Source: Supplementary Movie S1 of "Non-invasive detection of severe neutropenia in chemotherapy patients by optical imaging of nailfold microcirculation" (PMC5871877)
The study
The authors built a portable optical microscope that films blood flow through the skin of the nailfold of the ring finger. They ask whether such videos carry information on white blood cell status in patients given high-dose chemotherapy and an autologous stem-cell transplant.

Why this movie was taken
It is an example of raw recordings from one patient at two time points: baseline before chemotherapy (>1,500 neutrophils per µL) and severe neutropenia (<500 per µL). Two wide-field views are stacked. The frames have no labels; from the order in the caption the top is probably baseline and the bottom severe neutropenia, but this is not certain. No dye is used. Deep-blue light (about 420 nm) is absorbed by haemoglobin, so capillaries filled with red cells look dark on brighter skin. The camera ran at 60 frames per second in one-minute recordings, with a full field of 1360 × 1088 µm; playback speed, crop and scale here are not stated, and many frames are repeats.

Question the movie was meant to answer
What do the capillaries and the flow inside them look like in the two recordings, and how do the two views compare?

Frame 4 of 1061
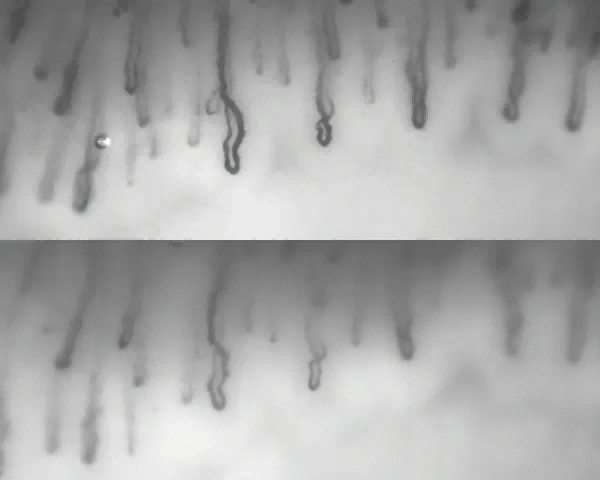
Nailfold capillaries are hairpin loops of the dermal papillae that lie almost flat under the skin here. An arteriole feeds a narrow arterial limb, blood turns at the apex toward the fingertip, and a usually wider venous limb drains it to the venous plexus. Haemoglobin absorbs the deep-blue light, so packed red cells make each lumen dark. White cells lack haemoglobin. In other studies, a neutrophil squeezing through a narrow capillary holds red cells up behind it and leaves a cell-poor gap ahead, seen as a pale gap moving with the flow. The experiment asks whether such gaps become rarer when chemotherapy depletes neutrophils.

Both views appear to show the same nailfold, since a long kinked loop and a short twisted neighbour recur in similar positions, so the capillary bed has kept its architecture between recordings. Red cells fill the loops in both, most sharply in the long loop of the upper view, where one limb is clearly thicker, probably the venous one. The lower loops look paler; less haemoglobin after chemotherapy could contribute, but focus, depth and lighting could too. One still cannot show flow, and I see no convincing white-cell gap; the bright bead is probably a surface bubble, not a leukocyte.

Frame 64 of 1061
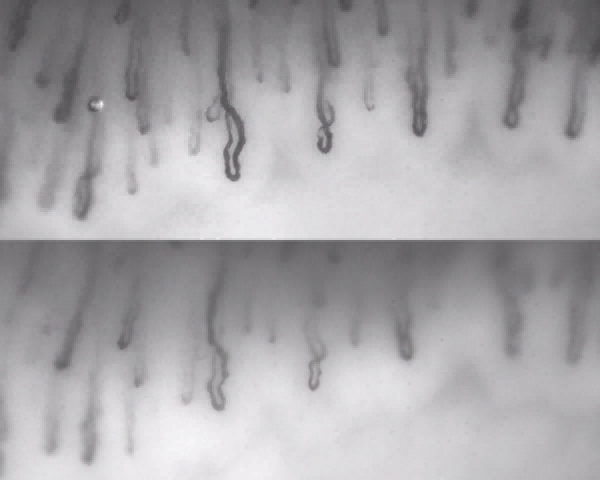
A red-cell-poor gap enters the twisted loop of the upper view and shows which way its blood flows. First one limb above the crossover opens, leaving a short stub of red cells; then that limb refills while the opening crosses over and reaches one side of the ring, where it lies at the end. The limb that opens and refills first is therefore the arterial one. The long loop beside it stays sharp and packed, so a focus change does not explain an opening that moves from place to place. A leukocyte with red cells held up behind it would produce this, and so would a stretch of plasma between red-cell trains.

In the upper long loop both limbs stay continuously dark around the apex, so no lasting stall or emptying occurs there. A dark column does not mean still blood: closely packed cells can stream past without changing the lumen's overall darkness.

The upper bed shifts as one, probably finger movement. The bead, wider than a capillary limb, drifts across the tissue independently of any vessel, strengthening the surface-bubble reading. The lower loops remain filled, with no clear travelling gap.

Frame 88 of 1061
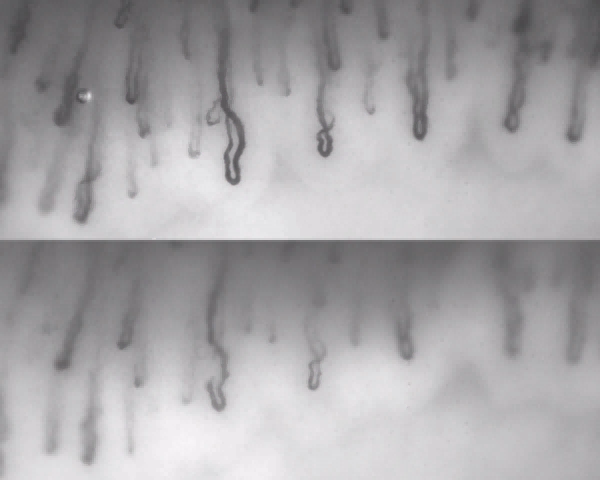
Red cells thin along a stretch of the lower long loop. At the end of the interval the thinner limb, probably the arterial one, loses its dark column from below the kink to about mid-limb, while the thicker limb and the bend stay filled. Nearby loops keep their sharpness, so a local red-cell-poor stretch is more likely than defocus. It is apparent only at the very end, so its direction and speed cannot yet be read. If this view is the neutropenic recording, the gap need not hold a neutrophil: plasma between red-cell trains, more likely at low haematocrit, or another leukocyte could look the same.

In the upper twisted loop, the gap that had entered the ring runs down its side, rounds the apex and leaves, and the ring closes behind it, so nothing lodged. A small opening follows in the feeding limb, and by the end a broader one is spreading there, so this loop receives red cells in trains separated by gaps. The upper long loop stays packed throughout. One gap in the lower long loop cannot establish a difference in frequency between the recordings.

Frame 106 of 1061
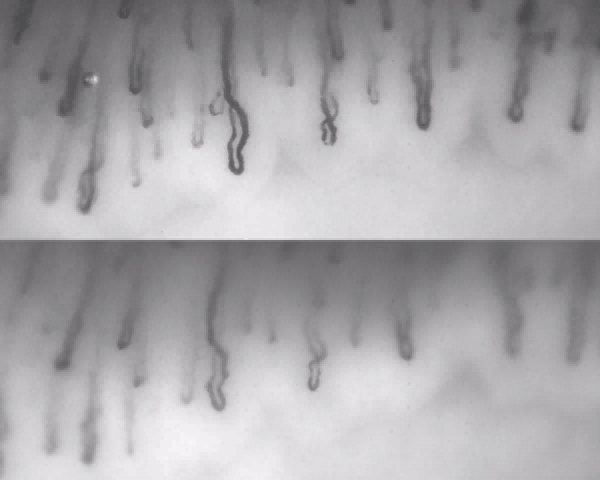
A broad red-cell-poor stretch travels through the twisted loop of the upper view, the largest gap so far. The feeding limb above the crossover starts with only a short stub of red cells. That limb then fills while the gap sits at the crossover, next opens along one side of the ring, and finally thins the apex as that side partly refills. This repeats the route of the earlier, smaller gap. A leukocyte slowing the red cells behind it would fit, but the few dark beads within the gap could equally be isolated red cells in plasma.

In the lower view's long loop, the gap runs down the thin limb, lies at the apex, and then climbs the thick limb as a paler stretch, all within about ten frames. The thin limb is therefore arterial here, and the gap was a passing cell-poor stretch, not a blockage. It covers about 12 pixels of vessel per frame, roughly 1 mm/s if the strip spans the whole field and time runs as in the upper view, several times faster than the gap in the twisted loop above. In such fast flow a gap is in sight only briefly. Both views thus show gaps, and so few events cannot rank their frequencies.

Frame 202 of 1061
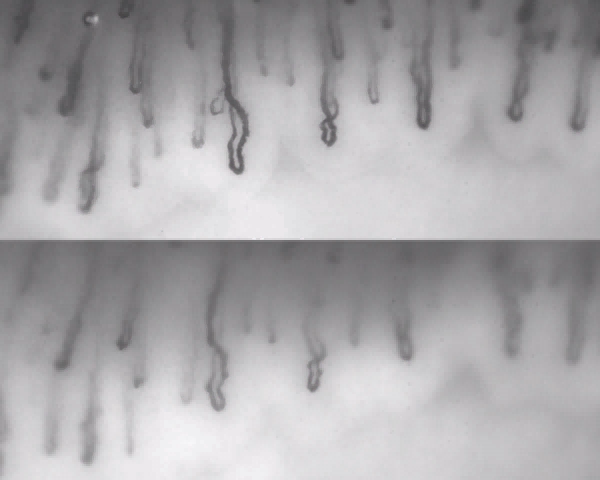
Red-cell-poor gaps now enter the long loop of the upper view, which had stayed packed until now. Two gaps descend its narrow limb in turn: each opens just below the kink, moves toward the apex while red cells refill behind it, and shortens on the way. The first takes about ten frames, the second about six, so flow had quickened. The narrow limb is therefore arterial. Each gap then rounds the apex and continues up the thick limb only as a faint pale streak, while nearby loops keep their sharpness, so neither defocus nor a lasting blockage explains it.

A leukocyte nearly filling the narrow lumen could hold back red cells and produce such gaps, while in a wider venous limb red cells can pass around it and mostly hide it. Plasma between red-cell trains remains possible, especially as the second gap carries a red-cell fragment.

The upper twisted loop clears its broad gap and passes smaller ones, the last late in the interval. The lower long loop shows no comparable break. More gaps above would fit baseline, but the lower loops' weaker contrast could conceal short ones, and the count is small.

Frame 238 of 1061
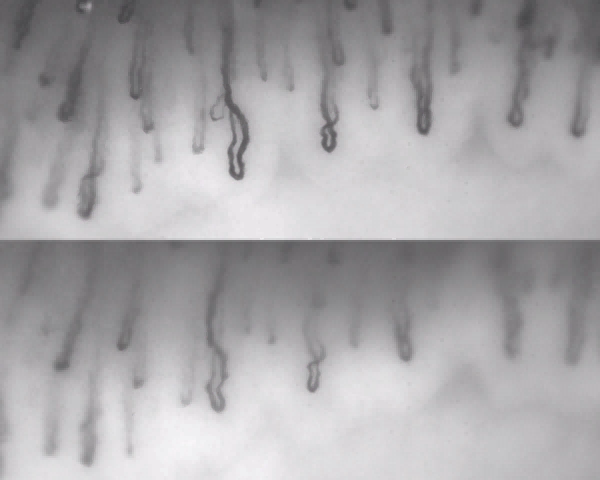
Red cells fill both limbs of the upper long loop again. The narrow limb that opened twice earlier stays continuous, and only a faint pale streak climbing the thick limb remains of the last gap, so whatever thinned the column moved on and left no plug behind. In the upper twisted loop a small opening leaves the far side of the ring early on, and the ring then stays closed.

Quiet spells like this are expected even at baseline. At 1,500 neutrophils per µL there is one in roughly 670,000 µm³ of blood, whereas a nailfold loop probably holds only tens of thousands, so most loopfuls should carry none. By the same reasoning, the two gaps close together last time need not both have been neutrophils; plasma between red-cell trains remains possible.

The lower loops stay filled with no clear travelling gap, though the twisted one looks slightly thinner on one side, too faintly to call. With both views nearly quiet, this interval does not separate the two recordings. The upper bed shifts together while the bead moves the opposite way, again placing the bead outside the vessels.

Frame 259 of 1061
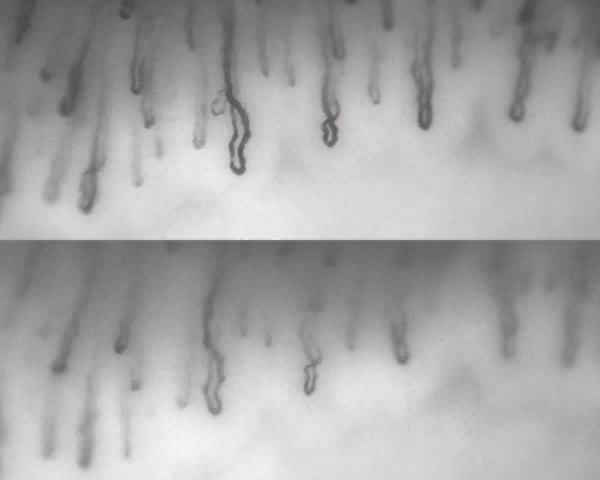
The upper long loop now passes two red-cell-poor gaps in quick succession. Each gap appears just below the kink, then lies closer to the apex while the column behind it refills, again marking the narrow limb as arterial. The first gap crosses the limb within about eight frames, rounds the apex and continues as a fainter pale streak in the thick limb; the second follows about twelve frames behind, carries red-cell fragments, and nears the apex at the end. The first gap's fading fits red cells closing in or passing around it in a wider lumen.

A leukocyte at either gap is plausible, but the two are less than a loopful of blood apart. Two neutrophils that close would be unlikely near 1,500 per µL, though baseline is only stated to exceed this. Uneven red-cell supply from the feeding arteriole could explain the second. The twisted neighbour passes a gap of its own down its feeding limb and along the ring, so both loops are receiving interrupted columns.

The lower long loop shows no matching gap, which fits neutropenia, but its weaker contrast could hide short ones.

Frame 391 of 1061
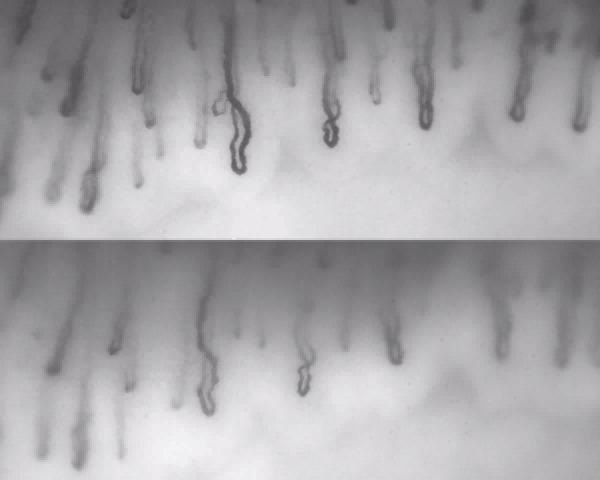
The upper long loop clears its latest gap round the apex within a few frames, leaving only a faint pale streak in the thick limb, and red cells then keep the narrow arterial limb packed for the rest of the interval. Whatever made those gaps passed through without lodging, so they came as a cluster followed by a quiet spell. Clustering fits uneven red-cell supply from the arteriole at least as well as separate neutrophils.

The twisted neighbour is not quiet. At least two clear gaps, and some shorter ones, enter its feeding limb, pass the crossover, run along the ring and round its apex, each in roughly fifteen to twenty frames. Adjacent capillaries therefore receive gaps on different schedules, so neither an interruption of flow to the whole bed nor a focus change can explain them.

The lower bed slides sideways early, probably from finger movement, then holds still. Its long loop shows no clear gap, and the faint loop beside it keeps its dark tip. The upper view thus gains gaps while the lower gains none, although weaker contrast below still limits the comparison.

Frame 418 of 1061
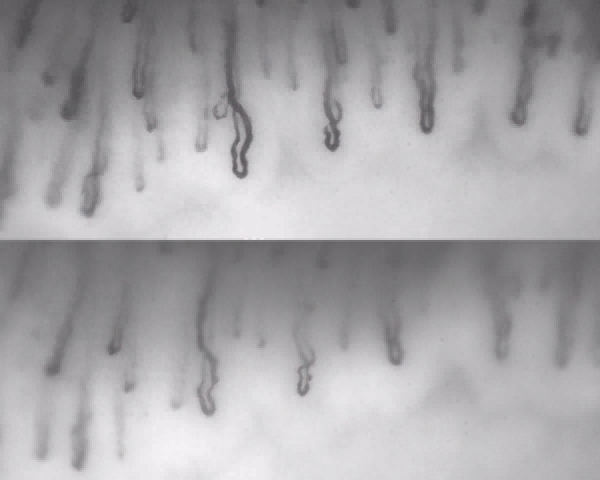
A red-cell-poor gap enters the upper twisted loop and moves through it. The feeding limb above the crossover pales along most of its length in mid-interval, then refills from behind while the opening reaches the crossover, and at the end the break lies just below it at the start of the ring. The upper bed shifts slightly at that moment, but a break that advances along the vessel while the neighbours stay sharp is flow, not focus. A leukocyte or plasma between red-cell trains would both fit.

The red cells of the upper long loop stay packed from the kink through the apex, so its quiet spell continues with no lodged cell.

In the lower view the long loop shows no clear gap. The lower twisted loop becomes uneven, with one side of its ring thinning to a partly beaded column while the other side stays continuous. Uneven red-cell filling is the likeliest reading: plasma between isolated red cells would look like this, and a leukocyte is possible but not needed. This leaves one definite travelling gap above and only an ambiguous change below.

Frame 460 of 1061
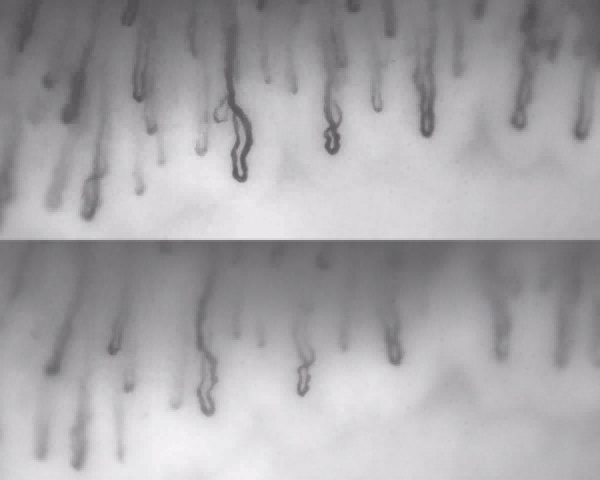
The upper twisted loop carries its gap away. The break below the crossover moves down one side of the ring, rounds the apex and climbs out through the draining limb as a fading pale stretch, with red cells closing behind it and the ring dark again afterwards. Whatever interrupted the column travelled the whole loop without lodging. A leukocyte would have had to deform through the tight ring to do this; a plasma stretch would pass as easily, so the transit does not identify it.

The upper long loop stays packed through its narrow arterial limb, apex and thick limb, extending its quiet spell. With few neutrophils expected per loopful, such a spell says little about the white-cell count.

In the lower view, red cells still fill the long loop without a clear travelling gap. The twisted loop keeps its thinner, beaded side, so that unevenness may partly reflect a narrow or slightly out-of-focus limb, not just passing plasma as I favoured before. The interval adds nothing new to the lower view's count.

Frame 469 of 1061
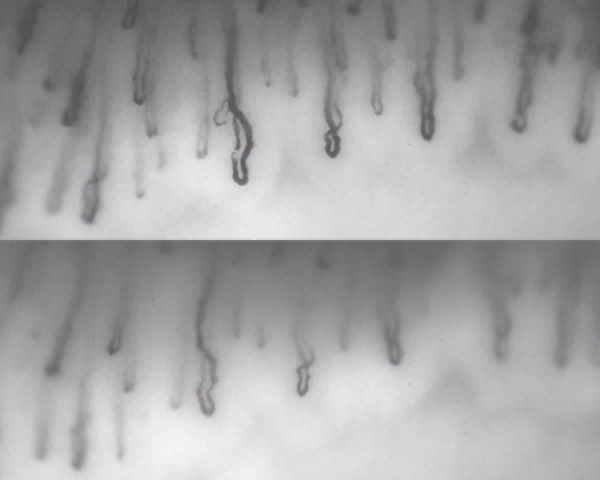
A red-cell-poor gap ends the quiet spell in the upper long loop and travels down its narrow arterial limb. The limb first empties just below the kink. A short red-cell column then enters behind the gap and lengthens as the opening moves toward the apex, reaching a little past mid-limb at the end. The thick limb and apex stay packed, so supply is interrupted only locally. The gap advances about 5 to 6 pixels per frame, roughly 0.5 mm/s if the strip spans the whole field.

The gap ends about two lumen widths long, and a pale red-cell fragment lies inside it. A leukocyte filling the narrow lumen, with red cells crowding behind it, is a good candidate, and this gap's isolation suits a lone cell better than the earlier cluster did. The fragment and shortening would also fit plasma between red-cell trains closing up. A smaller opening enters the twisted neighbour's feeding limb at about the same time, so a shared dip in supply is not excluded.

The lower long loop shows no matching gap. The imbalance leans toward the upper view being baseline, though weaker contrast below still limits the comparison.

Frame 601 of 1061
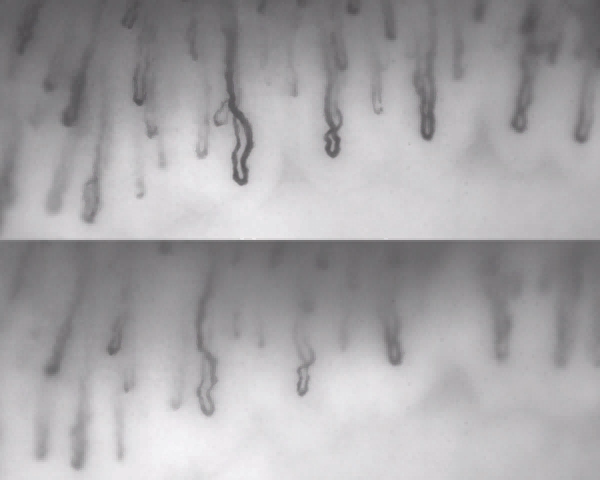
The upper long loop passes its gap on: the opening reaches the apex soon after the interval begins and continues up the thick limb as a thin pale streak, while red cells close the narrow limb behind it. Both limbs and the apex then stay packed. If a leukocyte made that gap, it deformed through the bend without lodging, and in the wider limb red cells could stream round it.

The twisted neighbour carries most of the traffic. Three further gaps pass down its feeding limb, cross over, and run along the ring to its apex, the later two starting as broad openings and becoming short and compact in the ring. They arrive while the long loop is quiet, so each capillary draws its own sequence of red-cell trains and gaps from the arterioles.

By the end the small loop beyond the twisted one thins to a partly beaded apex while the larger loops stay dark, perhaps from sparse red cells, though it lies near the detection limit.

In the lower view the long loop shows only faint pale streaks, well short of a clear gap. The extra gaps above add to the upper view's lead.

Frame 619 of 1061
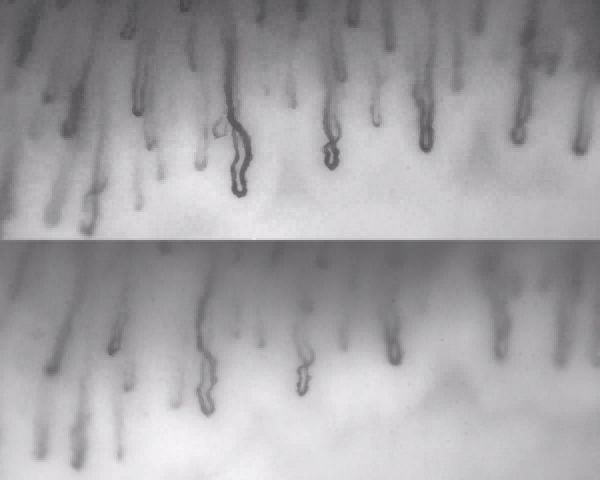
Red cells keep both limbs and the apex of the upper long loop packed throughout, extending its quiet spell while the whole upper bed slides slightly toward the fingertip, probably from finger movement. The twisted neighbour also keeps a closed ring.

The small loops still fill unevenly. The one beyond the twisted loop, beaded at its tip before, regains a smooth, continuous bend, so intermittent red-cell supply now looks likelier there, although focus may have changed as the bed moved. Another loop nearer the fingertip, on the far side of the long one, loses much of the dark column along one limb and stays pale to the end. A red-cell-poor stretch is plausible, but no moving edge shows direction or identifies a leukocyte.

In the lower view, the twisted loop's ring breaks into beads early, then becomes continuous again; plasma between isolated red cells could do this. The lower long loop shows no definite gap, so the comparison stays where it was.

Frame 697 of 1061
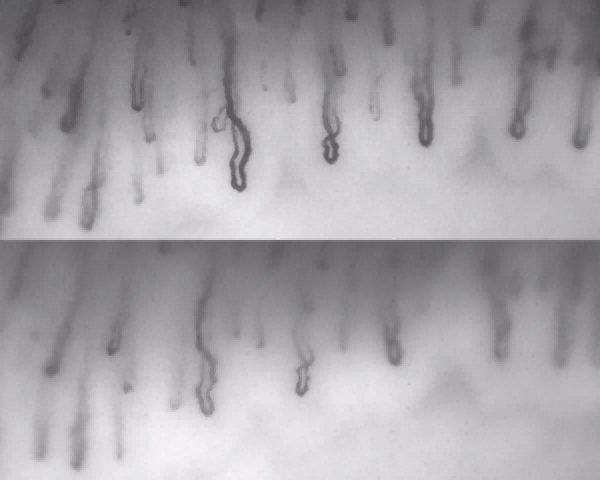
Another red-cell-poor gap crosses the twisted loop of the upper view. It opens broadly in the feeding limb, passes the crossover, shortens as it runs down one side of the ring, and is last seen fading on the far side beyond the apex. The bed barely moves during the early part of this passage and the long loop beside it stays packed, so this is flow rather than focus. A deformable leukocyte or a plasma stretch would both fit.

The fingertip-side loop that had paled along one limb regains a darker column and bend early on, so that paling was temporary rather than a lasting plug.

The small loop beyond the twisted one shrinks to little more than a dark tip, then breaks into beads. Sparse red cells separated by plasma would look like this, but the upper bed slides back from the fingertip late in the interval, so focus competes with intermittent supply.

In the lower view, the twisted ring stays essentially closed and the long loop shows no definite gap. One more traceable gap above, and none below, keeps the lean toward baseline in the upper view.

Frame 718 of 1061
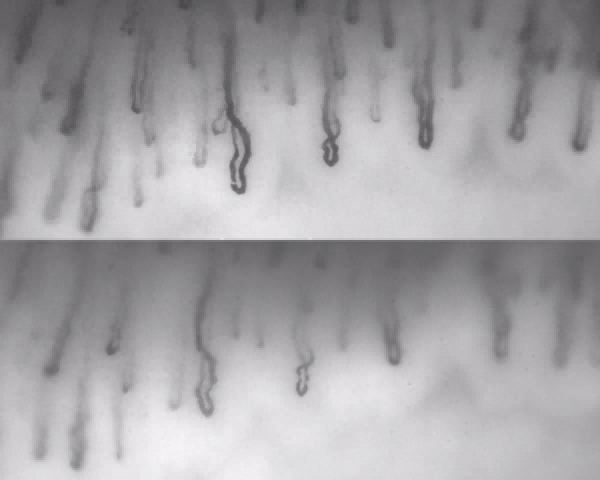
A single short gap enters the upper long loop and passes down its narrow arterial limb, ending the quiet spell. The limb is packed at first. The gap then opens just below the kink, reaches mid-limb with red cells already refilling behind it, and finally lies just above the apex, still only about one or two lumen widths long. A leukocyte nearly filling the lumen would explain an isolated, compact gap that persists along the limb better than a loose stretch of plasma would. Still, a fragment crosses it partway, so plasma between red-cell trains is not excluded. The thick limb stays packed, and nothing lodges before the apex.

The small loop beyond the twisted one regains a smoother tip as the upper bed slides toward the fingertip, so focus again competes with red-cell supply there.

In the lower view, the long loop shows no matching gap and the twisted ring only beads along one side. The lean toward the upper view being baseline strengthens slightly, still limited by the weaker lower contrast.

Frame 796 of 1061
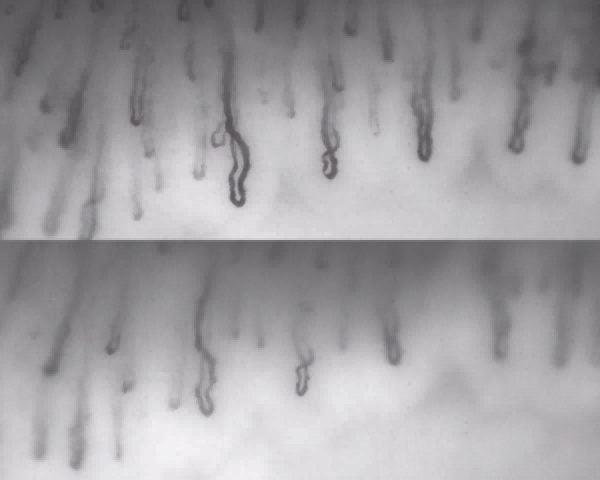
The isolated gap leaves the upper long loop without lodging. The pale spot rounds the apex early on and fades into a faint streak in the thick limb, and both limbs then stay packed. If a leukocyte made the gap, it deformed enough to round the bend, and red cells streaming past it in the wider venous limb would mostly hide it.

The upper twisted loop passes two gaps. A short one runs down the feeding limb and shows as a clear break on one side of the ring before it closes. Late in the interval a broad opening empties much of the feeding limb, crosses over and lies along the ring at the end. Both advance in the same arterial-to-venous order as earlier gaps, while neighbouring loops stay sharp.

The small loop beyond the twisted one fills irregularly: it breaks into beads, regains a smooth bend, then fades mostly to one limb after the bed has nearly stopped sliding. That moves me back toward sparse, intermittent red-cell supply over focus, though the loop remains faint.

In the lower view the long loop shows no definite gap. The lean toward baseline above strengthens slightly.

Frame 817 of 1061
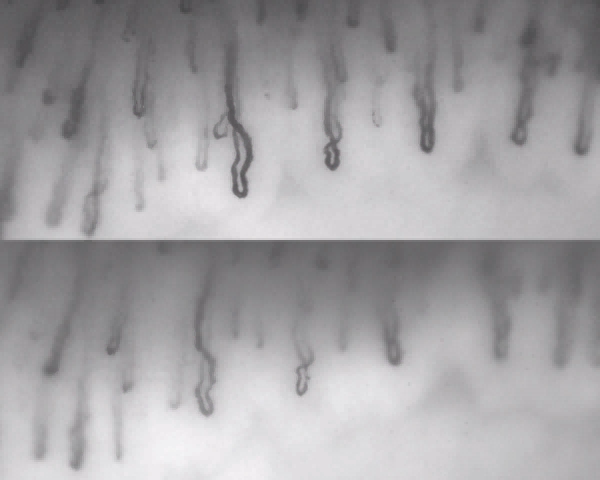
The upper twisted loop finishes passing its gap. The break on one side of the ring moves down to the apex, crosses to the far side and fades into the draining limb, while red cells close the ring behind it. The gap entered broad and left short and pale, as expected if red cells catch up and pass around whatever it holds in a wider lumen. Nothing lodged, and a plasma stretch or a passing leukocyte would both fit.

The upper long loop keeps both limbs and apex packed, a return to quiet after its last isolated gap.

The small loop beyond the twisted one nearly vanishes, then regains a faint tip that ends as a few dark beads. Its larger neighbours stay sharp throughout, which again favours sparse red cells spaced by plasma, although the loop is close to the detection limit.

In the lower view the long loop stays continuous and the twisted ring is only slightly uneven along one side. The comparison does not move.

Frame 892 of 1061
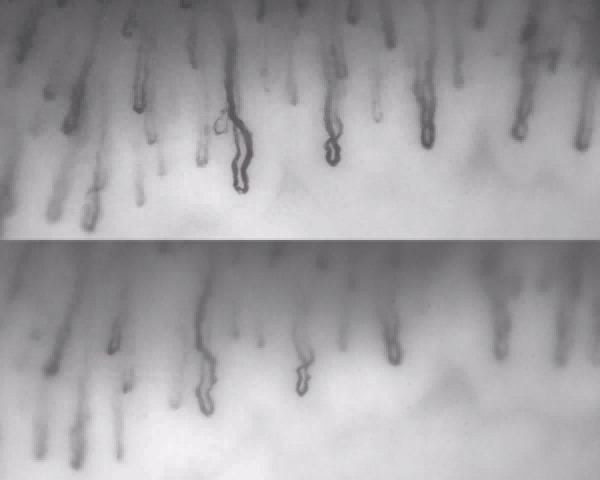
Red-cell-poor gaps return to the upper long loop, again as a close pair about thirty frames apart. The first opens below the kink, moves down the narrow arterial limb and shrinks to a small pale spot above the apex before red cells close over it. The second opens just below the kink as a longer stretch, carries fragments past mid-limb, and ends as a pale notch in the apex itself. The notch is the same gap carried downstream, since it can be followed along the whole limb. It kept its form into the bend, which suits a deformable leukocyte, but plasma between red-cell trains still fits.

The twisted neighbour keeps its ring closed for most of the interval, so this time the long loop carries the gaps while its neighbour is quiet.

The small loop beyond the twisted one alternates between beads and a smoother bend, so some narrow loops probably receive red cells intermittently.

In the lower view, the long loop and twisted ring stay essentially continuous. The lean toward baseline above grows slightly, but the close pairing could also come from uneven arteriolar supply, and weaker contrast below could hide short gaps.

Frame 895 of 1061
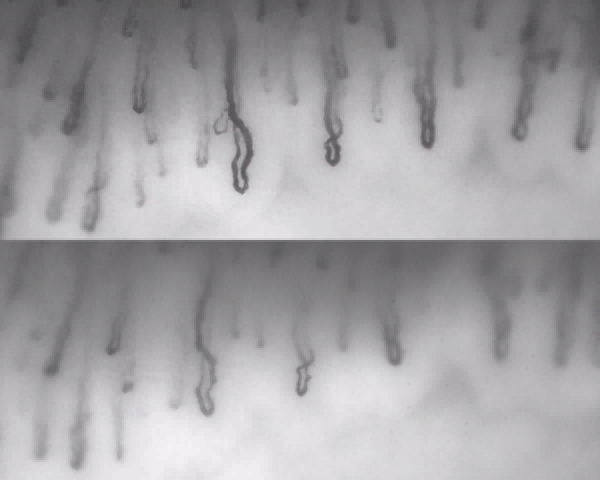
The pale notch in the upper long loop moves just past the tip of the apex within three frames and becomes fainter. Red cells close the bend behind it and the narrow limb is continuous, so whatever made the notch did not lodge and is passing into the thick limb. A deformable leukocyte entering the wider venous limb, where red cells could surround and partly hide it, would fit, but so would a short plasma stretch closing up, so the passage does not settle its identity.

In the twisted neighbour, the ring stays closed. The small loop beyond it breaks into separate dark fragments while its larger neighbours stay sharp, again fitting sparse red cells in plasma.

In the lower view, the long loop and twisted ring show no definite new gap, so the comparison is unchanged.

